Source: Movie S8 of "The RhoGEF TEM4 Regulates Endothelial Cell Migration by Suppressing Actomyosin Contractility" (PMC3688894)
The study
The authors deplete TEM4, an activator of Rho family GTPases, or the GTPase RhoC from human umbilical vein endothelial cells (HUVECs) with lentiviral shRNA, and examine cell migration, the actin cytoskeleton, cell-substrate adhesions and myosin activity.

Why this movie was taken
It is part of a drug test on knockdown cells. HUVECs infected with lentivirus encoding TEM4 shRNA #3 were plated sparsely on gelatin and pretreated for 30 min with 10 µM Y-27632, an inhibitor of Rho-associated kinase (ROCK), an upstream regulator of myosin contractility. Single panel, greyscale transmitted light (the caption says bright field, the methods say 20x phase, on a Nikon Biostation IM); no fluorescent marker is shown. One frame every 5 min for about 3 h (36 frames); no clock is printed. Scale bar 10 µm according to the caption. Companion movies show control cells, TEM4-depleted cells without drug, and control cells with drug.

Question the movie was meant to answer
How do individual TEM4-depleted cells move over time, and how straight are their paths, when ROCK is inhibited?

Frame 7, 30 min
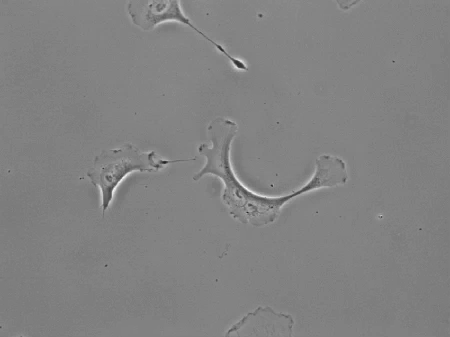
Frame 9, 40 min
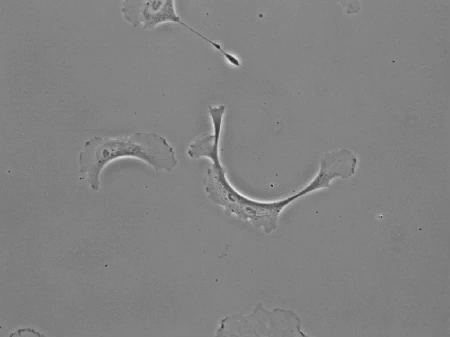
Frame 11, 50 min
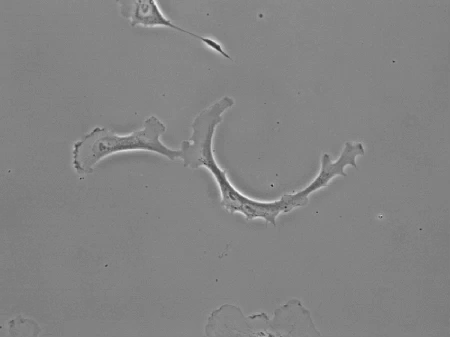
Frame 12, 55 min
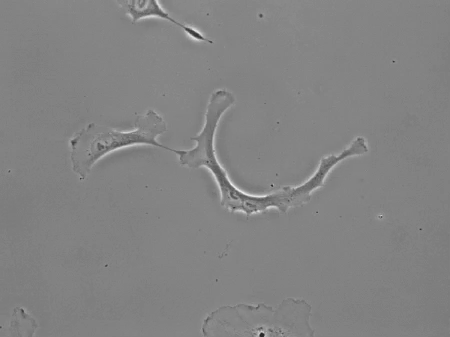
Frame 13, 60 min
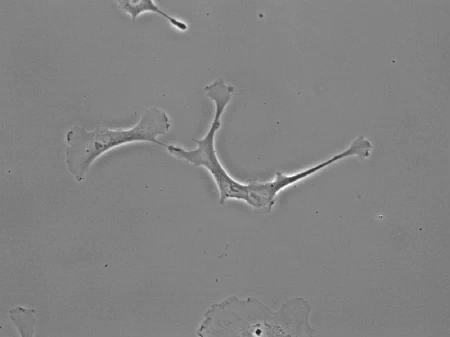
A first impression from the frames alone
Collapsed arms are refilled from the base by a lamella climbing the old shaft, in three different cells. Seen: distal fans shrink to a bead or spike while new lamella opens at the base or on both sides of the shaft. It advances along the shaft and absorbs it (large cell, upper arm 40-50, 65-70, 85-105, 115-120 and 145-160 min; right arm 75-90 min). The lower-left cell opens lamella on both sides of its tail before its old front is lost (120-125 min), and the fourth cell replaces its arm from the base (125-130 min). A failed arm therefore often becomes the route of the next front, not simply a discarded tail. At 65 and 145-150 min, tip collapse and spreading nearer the base fall in the same 5-min interval. Inference: residual adhesions or matrix footprints along the shaft, locally retained Rac/Cdc42 signals, or a shared membrane/actin pool freed by the collapsing tip could each favour regrowth there. Low ROCK activity may remove the suppression that normally keeps cell sides quiet. The background does not predict it.

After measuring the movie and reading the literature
Collapsed cell arms are often refilled by lamella
In 6 of 10 arm collapses examined in this movie, a blood-vessel cell sent a new flat sheet up the collapsing arm instead of discarding it; cells with neither drug nor gene silencing do this too, and whether old arms are preferred sites, and why, remains untested.

Sparse endothelial cells in this movie put out several arms, each a flat fan joined to the body by a thin shaft. The first reader noticed that when a fan shrinks to a bead, a new flat sheet often covers the shaft from its base. This is real in three cells, and 6 of the 9 listed events hold. As the tip half of an arm thins, its base half widens, for example 14/21 to 31/3 px in the large cell's right arm; one upper-arm event recovers the whole arm to its old tip (14/22 to 27/37). Three listed events do not fit: a side lobe at 40-50 min, no collapse at 115-120 min, and reversal along an uncollapsed tail at 120-125 min. Of 10 collapses examined, 6 were refilled and 4 were not. They were picked by eye and are not a census.

The causes offered are untested. What can be said is that neither the drug nor TEM4 loss is required. In control Movie S1, 2 of 3 measured arms were refilled. In TEM4-depleted cells without drug it was 1 of 2, and in control cells with drug 0 of 1. Whether either treatment changes the frequency cannot be judged from so few.

Whether old arms are preferred is unresolved. Gross new area per length of margin at arm bases was below the rest of the edge in three movies and not distinguishable in two. Against this, net change favoured proximal arms in the main movie and arms plus bases in Movie S2, and at frame 19, a plain refill, base gain was 6.8 against 2.7 elsewhere. The main test covers only the large cell, in 18 frames, and misses several collapse frames. An exchange of material from tip to base finds mixed support: the chosen refills look like one, but across all arm frames distal and basal changes correlate positively, and in two events the sheet starts before the tip is lost. Five-minute frames cannot settle order.

The best account, inferred at about 70%, is ordinary front switching in a multipolar cell, the shaft being absorbed by a sheet that grows past it. The source paper already describes collapsed areas protruding again in RhoC-depleted cells (Figure 4); Figure 8, which shows this drug experiment, does not address arms. Footprint-guided return and front switching are known in other cells. What remains is a small variant: refilling along an arm's shaft, seen in a handful of cells, with its cause open.

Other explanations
Chances below are for a contribution and may overlap.
(1) Low ROCK activity is required. Against: refills without drug, 2 of 3 arms in S1, 1 of 2 in S2; with drug in control cells 0 of 1. Requirement under 5%. An effect of the drug on frequency is untested.
(2) TEM4 loss is required. Against: S1. Under 3%; effect on frequency untested.
(3) Retraction-coupled spreading (membrane, tension or actin freed by the tip). For: in the 6 refills the base half widens as the tip half thins, though they were chosen for this; same-interval change at frames 13-14 and 30-31. Against: over all arm frames, distal and proximal-plus-base net changes correlate positively (r 0.44 main, 0.52 S1, 0.57 S2, 0.33 S3, 0.93 S9 with n = 5), opposite to an exchange; in two events (right arm frames 16-19, upper arm 17-21) basal sheet starts before the tip is lost. Class borders move with the cell, so this is weak. About 25%.
(4) Footprints or surviving adhesions guide regrowth. For: the sheet follows the track; net proximal change in main and S2, base gain at frame 19; footprints bias cells in PMC8257581. Against: gross gain ratios at or below 1. About 20%; untested without adhesion markers.
(5) Shaft swing or segmentation error. Against: thin ruffled sheets on both sides of shafts. Under 3%.

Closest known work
Nearest: PMC3688894 (source; passages and Figures 2, 4, 8 opened): collapsed areas protrude again in RhoC-depleted HUVECs. Same: collapse then re-protrusion at the same place. Differs: leading edge, not an arm shaft; not reported for controls or the drug. Left as new: only that a shaft is refilled from its base, in a few cells of S8, S1 and S2.
PMC8257581 (opened, passages): footprints bias cells to visited ground; whole-cell reversals on patterns.
PMC7153896 (opened, passages): front lost and regrown at the opposite end on microlanes; no shaft refilling.
PMC4766498 (opened, passages): Y-27632 induces protrusion, washout retraction, in fibroblasts.
PMC3914813 (abstract only): transient lamellipodia form and retract in all directions; one may take the lead.
PMC10881163 (abstract only): fibroblast transient protrusions and abrupt tail retraction. Retraction-induced protrusion is also recalled from memory, not checked.

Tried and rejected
First segmentation missed thin lamella; replaced. Phase-correlation drift followed the cells; not used. Three of four debris spots unusable. Lines showing no refill: large upper arm at 40 min, S1 right cell's left arm (19/20 to 0/0), S9 arm; S2 middle cell only briefly. S9 and S3 decode to 16 frames, so their interval may differ; no rates are compared across conditions. The margin test omits several refill frames and cannot refute a preference. Searches found no paper on refilling of an arm shaft in endothelial cells; titles and abstracts only.

